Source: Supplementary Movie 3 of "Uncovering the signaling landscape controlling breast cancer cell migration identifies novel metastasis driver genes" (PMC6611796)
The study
The authors knock down signalling genes one by one with siRNA in two human triple-negative breast cancer cell lines, Hs578T and MDA-MB-231, and measure how each knockdown affects cell movement, first from tracks left in a bead layer and then by live imaging.

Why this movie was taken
It is the mock transfection control for Hs578T in the live imaging assay, the reference for films of knockdown cells. The cells stably express GFP, shown in grey; GFP here marks the cells and is not reported as a sensor. About 65 h after transfection they were seeded on fibronectin-coated glass-bottom plates in full medium. Widefield microscope, 20x objective, 2x2 stitched fields, single panel. One frame every 12 min, for about 12 h (64 frames in the file). No clock or scale bar is printed in the frames shown.

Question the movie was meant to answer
How do individual control Hs578T cells behave over about half a day without a gene knockdown: do they move, how far, and does their shape change?

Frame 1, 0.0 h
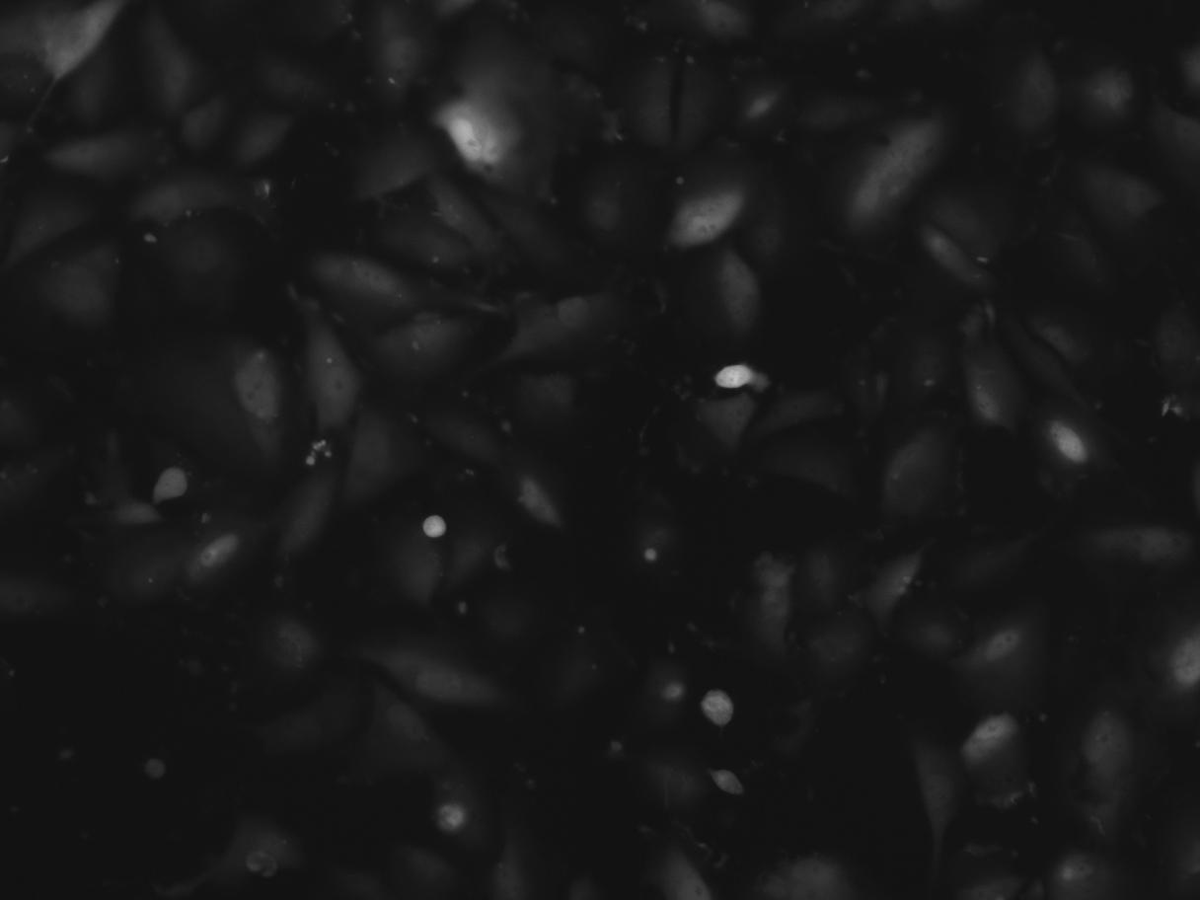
Hs578T cells are mesenchymal-like triple-negative breast cancer cells, known from other work to migrate largely as individuals. On fibronectin, integrins link the matrix to actin. Rac- and Arp2/3-driven polymerization pushes out a lamella, new adhesions grip, and Rho-driven myosin contraction pulls the body forward and releases the rear. Displacement and shape therefore both read out the same balance of protrusion, adhesion and contraction. The siRNA screen perturbs the signals that set this balance; these mock-transfected cells supply the baseline.

At the start most cells have already attached and spread. Many are spindle-shaped or triangular, some with a tapering process that could be a trailing tail, while others are broad and faint, as expected where cytoplasm is thin. They lie close together with gaps between them, so neighbours may well steer or block one another. A few cells are small, compact and bright: rounding thickens the cell under widefield, so these could be mitotic, poorly attached or dying, and a single frame cannot say which. Brightness also varies with GFP expression, so it does not report signalling or motility. Elongation suggests that many cells are polarized, but which end leads, and whether they move at all, must come from later frames.

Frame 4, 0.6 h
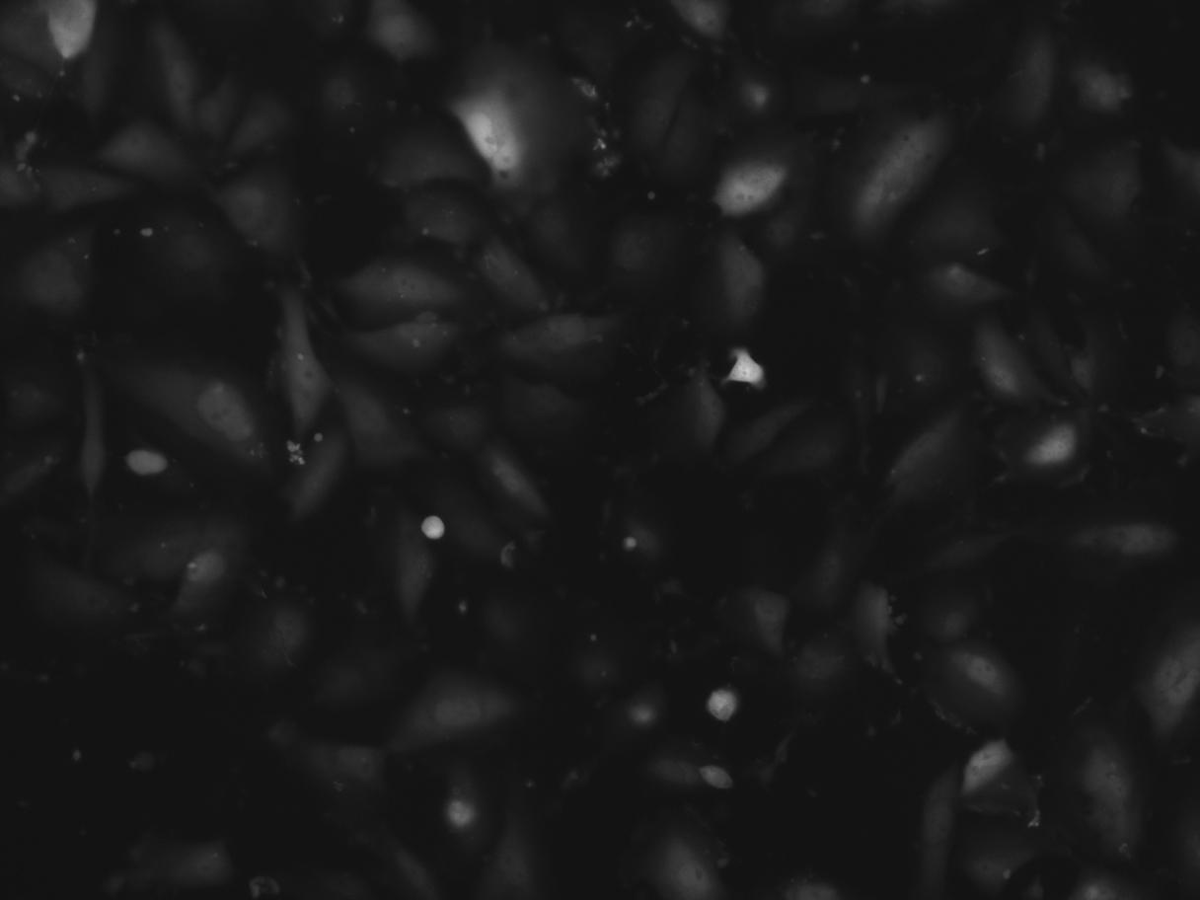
The control cells are already remodelling their polarity within 36 min, and some are moving, so protrusion and contraction are active without any knockdown. One bright, lens-shaped cell advances by about three-quarters of its length, keeping its shape as expected when front extension and rear retraction stay matched. Other cells mainly change form: one spindle becomes a broad triangle, while a triangular cell narrows into a long spindle. The large elongated cell beside the advancing one barely shifts, so motility varies between neighbours.

The most compact bright cell extends a process on one side, then the opposite side, and finally becomes three-cornered. That makes it a living, protrusive cell rather than a mitotic or dying one; probably several Rac-driven fronts are competing without a stable winner. Two round cells stay round and nearly in place, so their state remains open. Bright specks at some cell edges could be retraction remnants or ruffles.

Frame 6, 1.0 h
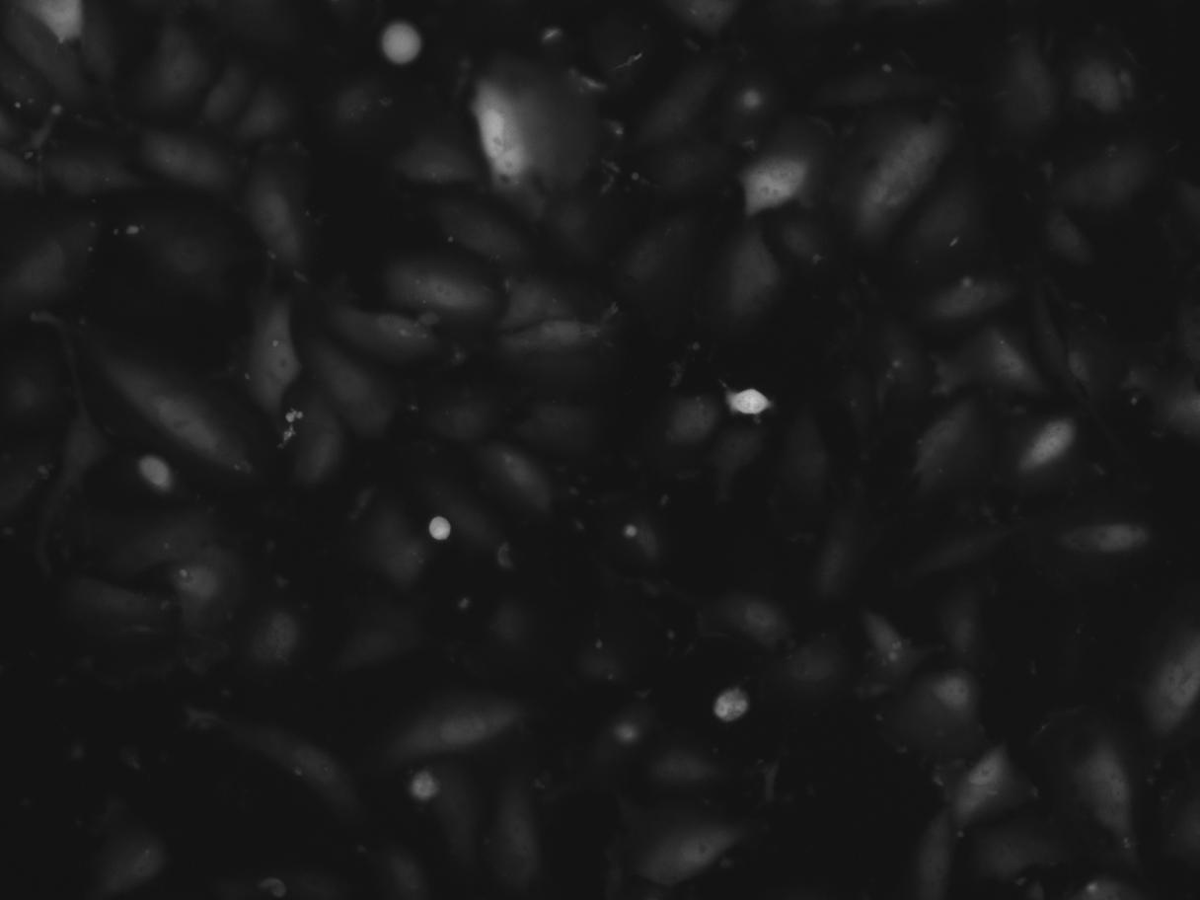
One spread control cell rounds up within a single 12-min interval and stays spherical, becoming much brighter as its cytoplasm thickens. This is probably entry into mitosis: in other cells, Ect2-RhoA signalling stiffens the actomyosin cortex while adhesions are dismantled and the cell swells. Abrupt detachment or early death would look similar, so division into two daughters is the test.

Most other cells keep remodelling where they are or creeping along. The large broad cell near the small oval one narrows into a long spindle, mostly in the first 12 min, while its slim neighbour gains a curved, drawn-out process. The lens-shaped migrant continues more slowly and becomes more angular.

The compact, brightest cell now shifts about one body length, passing from three corners to an oval and then to two opposed tips. A fine strand on its trailing side is probably a retraction fibre, still adhering to fibronectin. Its unstable protrusions are therefore now accompanied by net movement.

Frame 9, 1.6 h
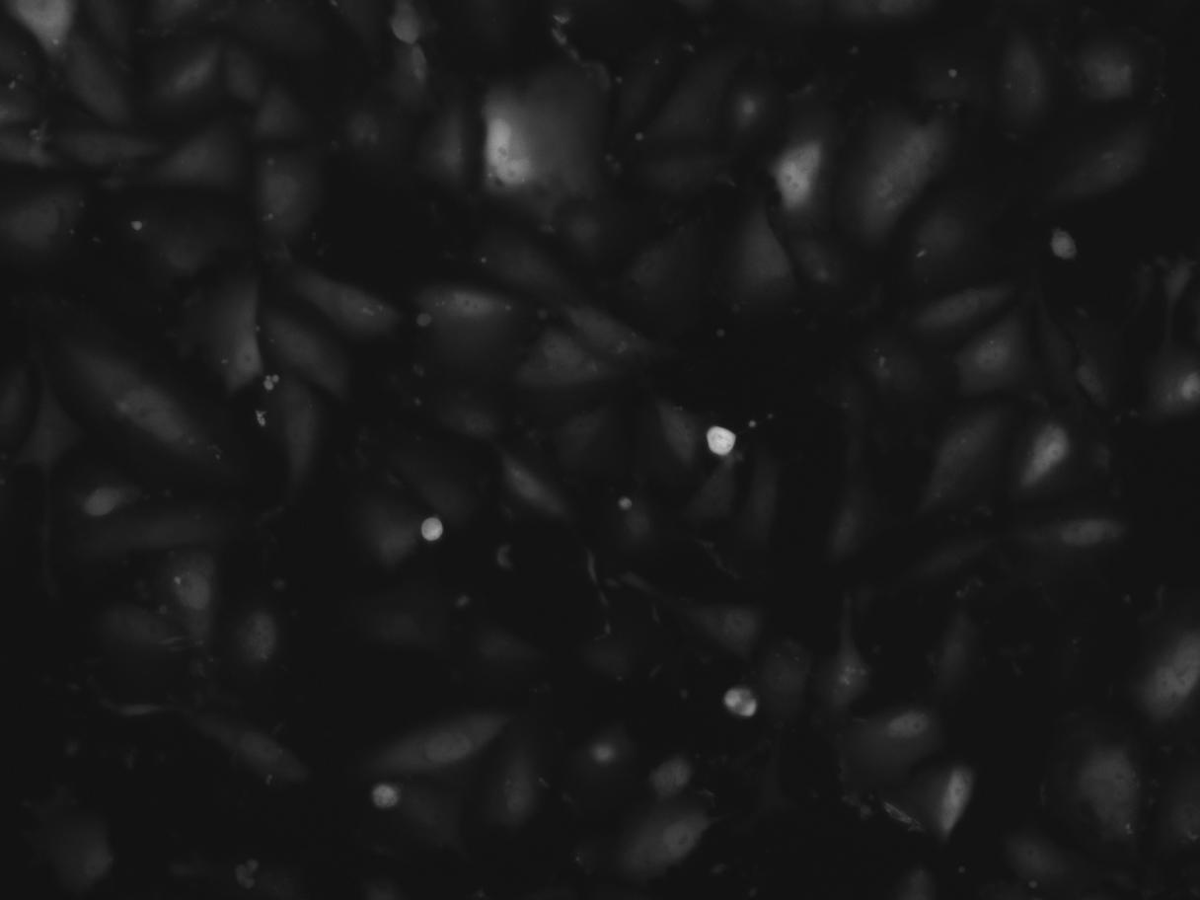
The spherical cell near the field's edge completes division: it is still a single sphere at 1.2 h, but two small, bright rounded bodies lie side by side by 1.4 h. By 1.6 h both are dimmer and longer, so the daughters are already flattening back onto fibronectin. This supports mitotic rounding over detachment or death. Cleavage by a RhoA-driven actomyosin ring, then renewed integrin adhesion, would explain the sequence.

The brightest compact cell travels about another body length but loses its tips and is nearly round by 1.6 h, leaving specks along its trailing side, probably torn retraction fibres. Movement and shape are thus loosely coupled here. The small oval cell does the reverse, shifting more than a body length while compact, then flattening and elongating.

A slender cell also shrinks into a small, brighter body. It is much smaller than the mitotic sphere, so detachment or death is as plausible as division. Two compact round cells barely move, and one stays mottled, perhaps unhealthy.

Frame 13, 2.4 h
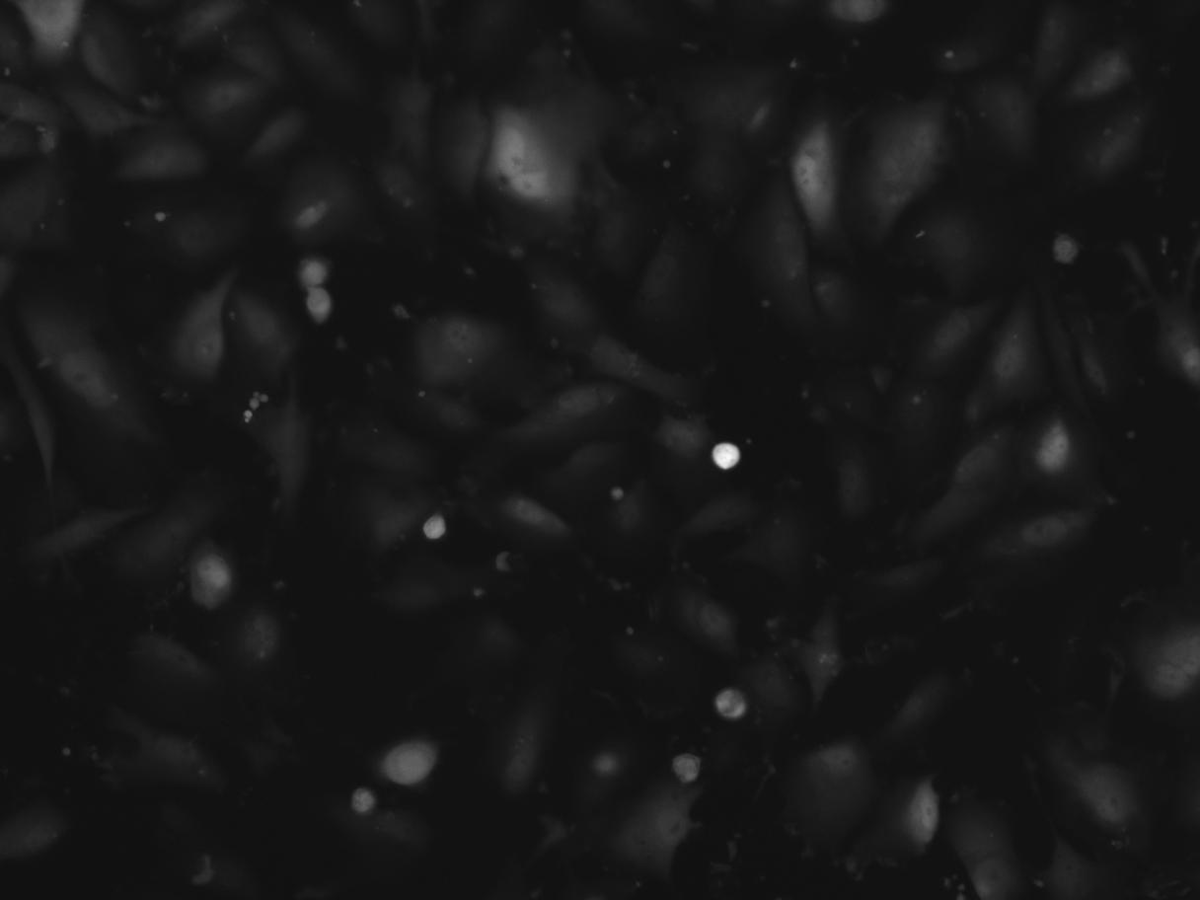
A second control cell passes from spindle to daughters within about 36 min, so this mock-transfected population is cycling as well as migrating. The spindle pulls in its far end and brightens by 1.8 h, is a smooth sphere at 2.0 and 2.2 h, and has become two touching, rounded bodies by 2.4 h. The short spherical phase fits mitosis, probably with spindle assembly and chromosome alignment inside the stiffened cortex before cleavage, though GFP does not show chromosomes. The daughters have yet to respread.

Two more spread cells shorten into bright ovals, mostly between 2.2 and 2.4 h. They may be entering mitosis, but adhesion loss would look the same so far.

The brightest compact cell, a traveller until now, stays round and moves only a fraction of its length, as expected if it has lost a productive front. The small oval cell near the broad lower cell rounds and turns mottled without dividing, so detachment or early death is possible. Meanwhile a bright triangular cell lengthens into a spindle almost in place: shape again changes with little displacement.

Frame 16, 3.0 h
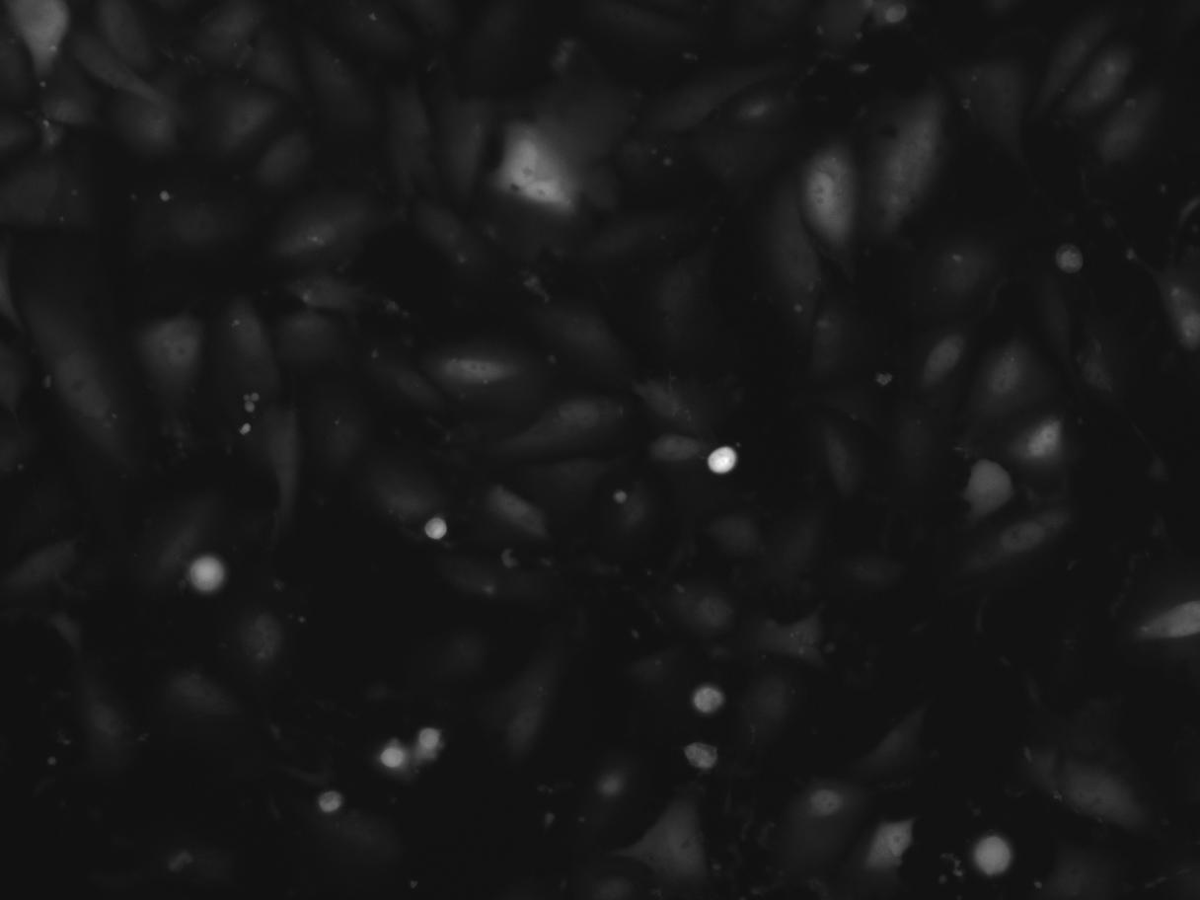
The control population keeps cycling while it remodels. One of the two cells that shortened into an oval by 2.4 h becomes a sphere, holds it through 2.8 h, then appears as two smaller, bright bodies at 3.0 h, so its rounding was mitotic. The other also becomes spherical but has not divided; it may still be aligning chromosomes, though arrest or detachment remains possible.

The daughters born by 2.4 h do not re-adhere together: at 2.8 h one is still a small bright sphere beside a dimmer, flattening sister, and only by 3.0 h are both flat. Falling cortical tension and renewed integrin adhesion with Rac-driven spreading would explain the flattening; why one lags is unclear. Two more spread cells retract: one passes through a teardrop to a sphere, the other collapses between 2.8 and 3.0 h but still has a corner, perhaps a last adhesion. Both are mitotic candidates.

Shape change without much travel also continues: a broad cell in the upper middle and another at the field's edge narrow into spindles. The brightest compact cell stays nearly in place. A small round cell beside the new daughters shifts about a body length without a visible front, so passive drift or pushing could explain it.

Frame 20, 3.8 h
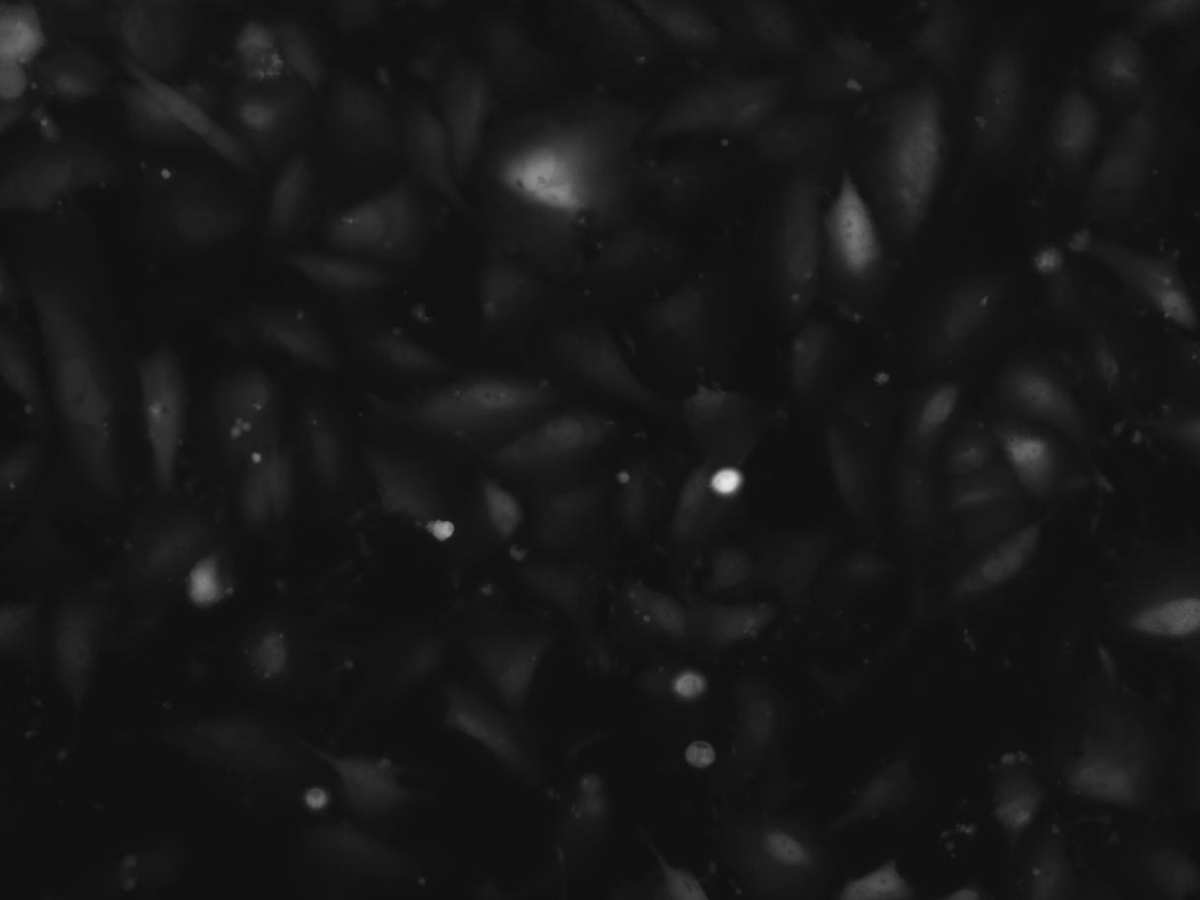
The control cells link division directly to migration. The two daughters that appeared at 3.0 h flatten within 12 min and are elongated by 3.4 h. By 3.8 h they have separated by several times their original spacing, one drawing out a long, thin process. Renewed adhesion and Rac-driven protrusion probably let each polarize away from its sister.

The lower-right sphere divides too: at 3.4 h it breaks into lobed, blebbing bodies, and by 3.6 h a small triangular cell is already crawling away from the site with its other half left near the field's edge. The sphere on the left becomes two touching bodies at 3.6 h; by 3.8 h one daughter is flattening while the other stays bright and thick, so the sisters re-adhere unequally. The cell that kept a corner at 3.0 h rounds, turns lopsided, then breaks into a cluster of small round bodies before two dim, flattened forms occupy its place. Cytokinesis with cortical blebbing, as known from other cells, fits best, but fragmentation is not excluded.

The bright lens-shaped migrant advances more than half its length, narrowing to a point at its trailing end. The brightest compact cell stays rounded, moving less than its own diameter.

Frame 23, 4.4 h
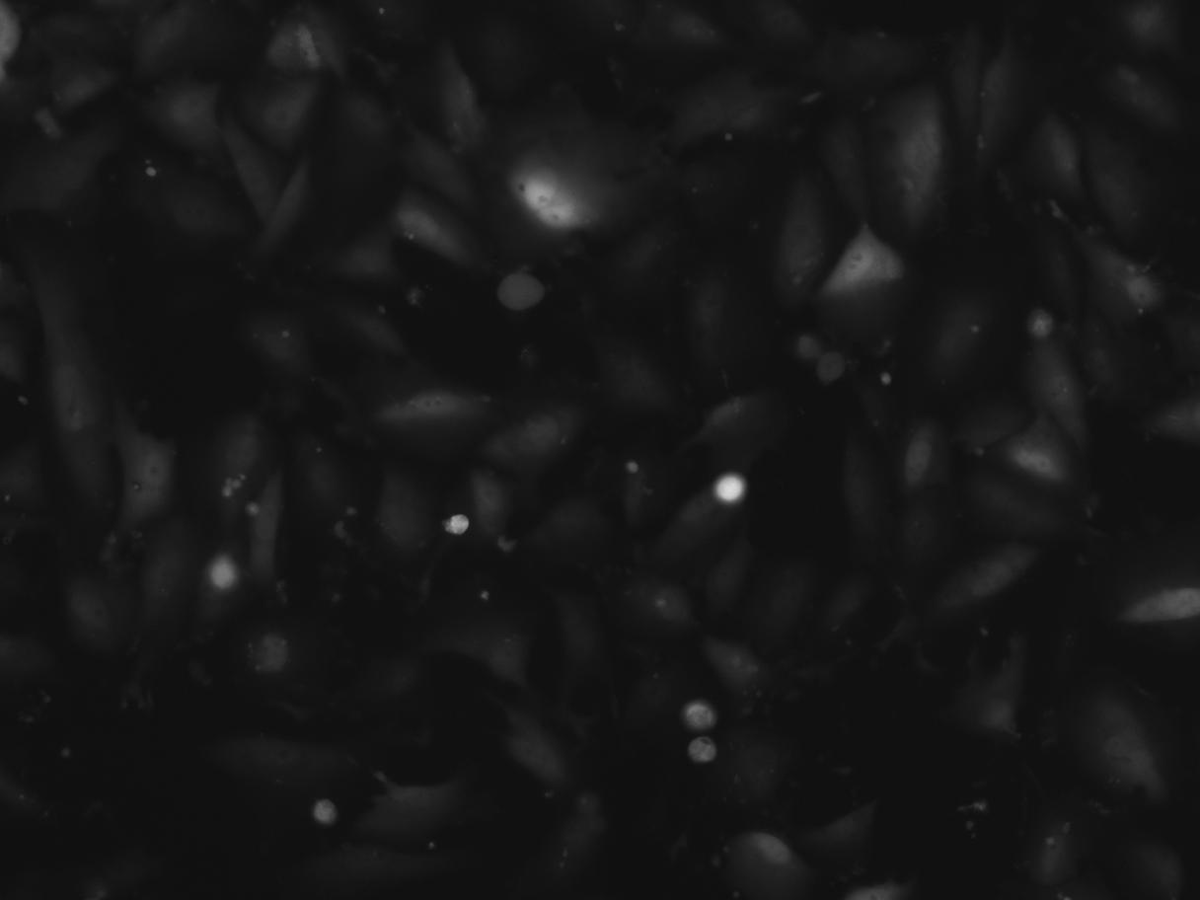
The control population keeps producing both dividing and migrating cells. A dim spread cell below the bright pointed migrant rounds into a sphere by 4.0 h, holds it at 4.2 h, and is two rounded bodies at 4.4 h, the same rapid sequence as earlier divisions. Another dim cell shortens to an oval at 4.2 h and is nearly spherical at 4.4 h, a new mitotic candidate. On the left, the slower daughter from the 3.6 h division is still a bright sphere at 4.4 h, with a dim spread cell, probably its sister, against it.

The migrant's pointed rear retracts further than its front advances while that front fans out, turning it into a broad triangle; probably Rac-driven lamella widening accompanies myosin-driven tail release. The young daughter at lower right moves over a body length, fastest by 4.0 h when it drags a tail behind a ruffled front, then becomes multi-cornered as it slows. Cells can therefore migrate within an hour of cytokinesis.

The brightest compact cell stays round. Having been nearly round since 1.6 h, it far outlasts the dividers' mitotic phases, so ordinary mitosis is unlikely; weak adhesion or arrest fits better. One mottled round cell drifts toward another without a visible front, possibly passively.

